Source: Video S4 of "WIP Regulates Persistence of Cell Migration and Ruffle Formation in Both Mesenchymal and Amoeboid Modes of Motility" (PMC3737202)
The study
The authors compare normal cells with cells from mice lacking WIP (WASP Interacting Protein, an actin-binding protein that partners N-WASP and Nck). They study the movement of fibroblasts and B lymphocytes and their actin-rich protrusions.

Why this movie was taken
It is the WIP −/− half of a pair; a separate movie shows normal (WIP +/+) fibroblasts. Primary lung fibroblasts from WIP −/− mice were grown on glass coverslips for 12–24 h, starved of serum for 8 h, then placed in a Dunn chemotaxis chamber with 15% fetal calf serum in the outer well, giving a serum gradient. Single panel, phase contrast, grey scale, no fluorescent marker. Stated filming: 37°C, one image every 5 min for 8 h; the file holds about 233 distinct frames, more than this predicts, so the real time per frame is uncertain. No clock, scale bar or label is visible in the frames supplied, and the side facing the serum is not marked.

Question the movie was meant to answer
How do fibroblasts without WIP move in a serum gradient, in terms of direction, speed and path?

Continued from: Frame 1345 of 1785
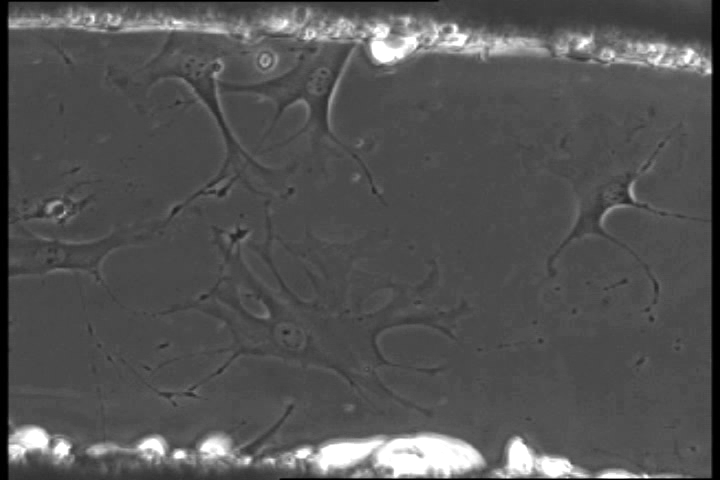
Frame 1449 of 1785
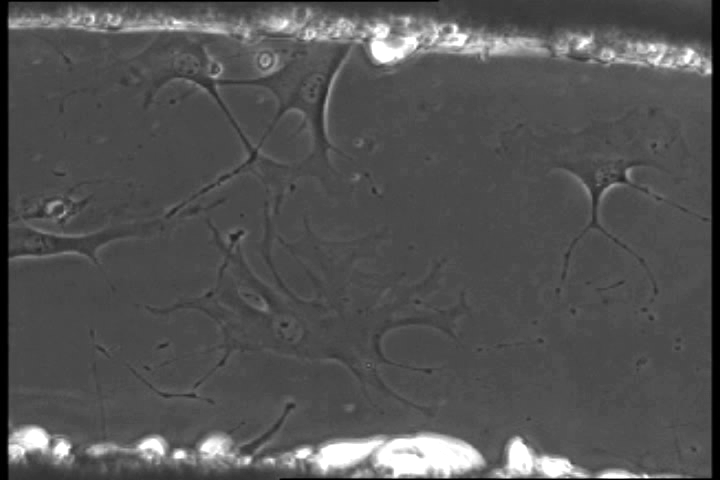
The isolated fibroblast repolarises toward the nearer bridge edge, with one broad front and a drawn-out rear. Dense ruffles appear first at both ends of the faint sheet beyond its nucleus, then the sheet resolves into a scalloped lamellipodium over seven nuclear diameters wide. Its beaded upper arm shrinks into this sheet, leaving a dense spot, so what I called a trailing arm now lies within the front. Behind, the concave flanks close in gradually until a narrow stalk forks into two fibres with nearly fixed tips, as expected if myosin tension narrows the body between surviving adhesions. The nucleus advances by most of its diameter, reversing the earlier drift toward mid-bridge, so that drift was not a stable response to serum.

The lower fibroblast finally sheds its rear. Within about 10 min its trailing fibres part from the body and the strand reaching toward the radiating cell breaks, leaving beaded lengths standing on the glass, while its nucleus moves over half a diameter and its body elongates along the bridge. The neighbour's mid-bridge arm thins to a taut shaft. The cell with the long process empties one arm to a thread ending in dense remnants while thin sheet spreads beside it. The radiating cell still does not travel. Without WIP, these cells can build wide lamellipodia, but a lasting shared heading is not evident.

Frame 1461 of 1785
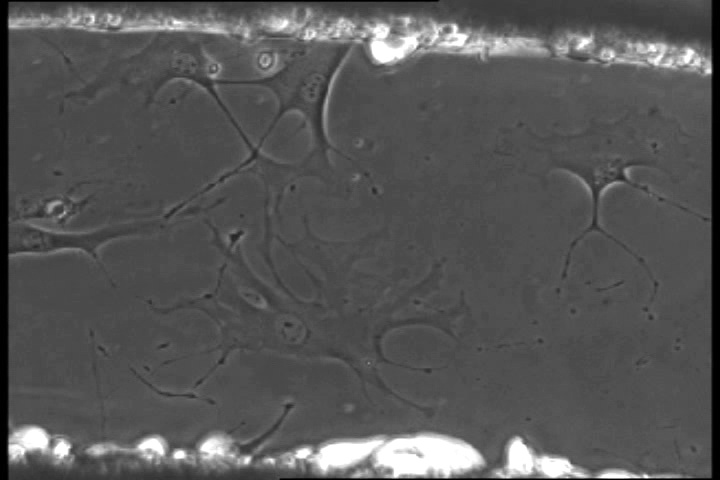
The neighbour along the bridge edge is showing a fresh front lengthwise. Between two acquired images, a faint sheet with a ragged, dense margin appears on its side away from the long-process cell, reaching between four and five nuclear diameters beyond a nucleus that hardly moves. This probably reflects Arp2/3-driven protrusion with ruffling, but scattered dense spots already stood there, so a sheet too thin to show may have lifted its edge. Its mid-bridge shaft stays taut, so adhesion at that end still resists travel.

The isolated fibroblast's broad lamellipodium slips back slightly over its middle stretch and loses dense ruffles, while its nucleus, stalk and forked tips hold. Its repolarisation has therefore not yet produced a further step. In the cell with the long process, the straight thread to the dense remnants holds, so that arm remains tethered. Between it and the radiating cell, thin margins draw into a smooth rounded gap. Protrusion again outruns body movement, with headings still differing.

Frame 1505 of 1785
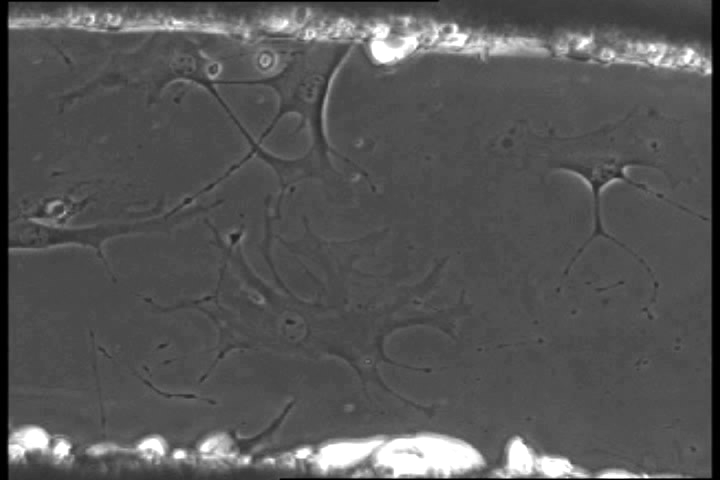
Part of the mid-bridge attachment is failing while the bodies it connects stay put. The outer end of the strand beyond the neighbour's taut shaft stays smooth and dense for most of the interval. Within about one distinct image it then collapses into beads, leaving a swelling about one nuclear diameter back and a thin thread to the old contact. This fits cytoplasm withdrawing under tension while the tip stays stuck, though several processes cross here and ownership is unclear. The contact is probably weak, so my idea that it anchors the neighbour looks less secure.

The neighbour's new front gains a dense ruffle at its corner, then loses it without further advance. The isolated fibroblast also ruffles one end of its lamellipodium, which settles to a dense spot, while the scalloped margin smooths into a faint arc. Its fork slips slightly rearward and the nucleus holds. The radiating cell extends a pointed finger where the rounded gap lay, again without travel. Even established fronts do not yet carry these bodies forward.

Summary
Fibroblasts without WIP build actin-driven sheets and arms, grip the glass, and pull with probable myosin tension until old adhesions fail. The file holds about 92 acquired images, the rest being repeats or blends; at the stated 5 min each they span about 7.6 h, and the last one stands still from about frame 1495. Times below use this.

Until about frame 229 (1.2 h), the cells mostly remodelled in place. By frame 417 (2.2 h), the isolated cell had lost one of two competing fronts and polarised. It then turned and formed a tail by frame 801 (4.1 h), which drained to a beaded thread by frame 1061 (5.4 h) without breaking, while the long-process cell lost its process. By frame 1449 (7.3 h), the isolated cell had built a broad lamellipodium facing back toward the nearer bridge edge.

The most persistent cell was easy to miss. The lower fibroblast crept steadily away from the opposite edge, about seven nuclear diameters by frame 1505, and broke from its trailing fibres shortly before frame 1449.

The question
The movie answers this partly. Movement without WIP is intermittent and variable between cells, but not clearly slow. The isolated cell covers about a dozen nuclear diameters yet finishes within one of its start (frames 5, 501, 877, 1333 and 1505). The neighbour also goes out and largely returns. The lower fibroblast follows a nearly straight, oblique path across the bridge, and the radiating and long-process cells end between one and two diameters away in roughly the same oblique direction, so a weak shared bias cannot be excluded.

In the normal-cell movie, all seven fibroblasts whose nuclei could be followed end nearer the same bridge edge, by about half to four nuclear diameters. Here three of five do so, toward the corresponding edge if both movies were oriented alike. This suggests less consistent direction without WIP, but the serum side is unmarked and a few cells from one field each cannot establish it. In other work, WIP knockdown disrupted fibroblast chemotaxis toward PDGF in Dunn chambers, while cells lacking WIP migrated faster in scratch assays and spread and adhered more (PMC3397550). Absolute speed cannot be measured without a scale.

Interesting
1. One cell persists while two reverse (frames 5 to 1505). Persistence may depend on keeping a single front more than on WIP itself. I am confident of the paths, unsure of the cause. Track many cells of both genotypes with and without a gradient, imaging Rac activity.

2. Tails empty before their tips release (frames 877, 1061 and 1505), whereas the isolated cell's earlier rear spike snapped back at frame 509. Its nucleus kept moving while the tail drained, so slow release need not stop travel. I am fairly confident that release is slow, but not that WIP controls it. Image paxillin and myosin, restore WIP, and vary fibronectin density or inhibit ROCK.

3. Beaded remnants stay on the glass, and arms of two cells later reach one of them (frame 1249). Remnants could be retraction fibres, perhaps with migrasomes, that guide or hold later protrusions. Persistence is clear; guidance is a guess, since the arms may meet there by chance. Label tetraspanin-4 and integrins, remove remnants by laser, and measure whether arms still arrive.

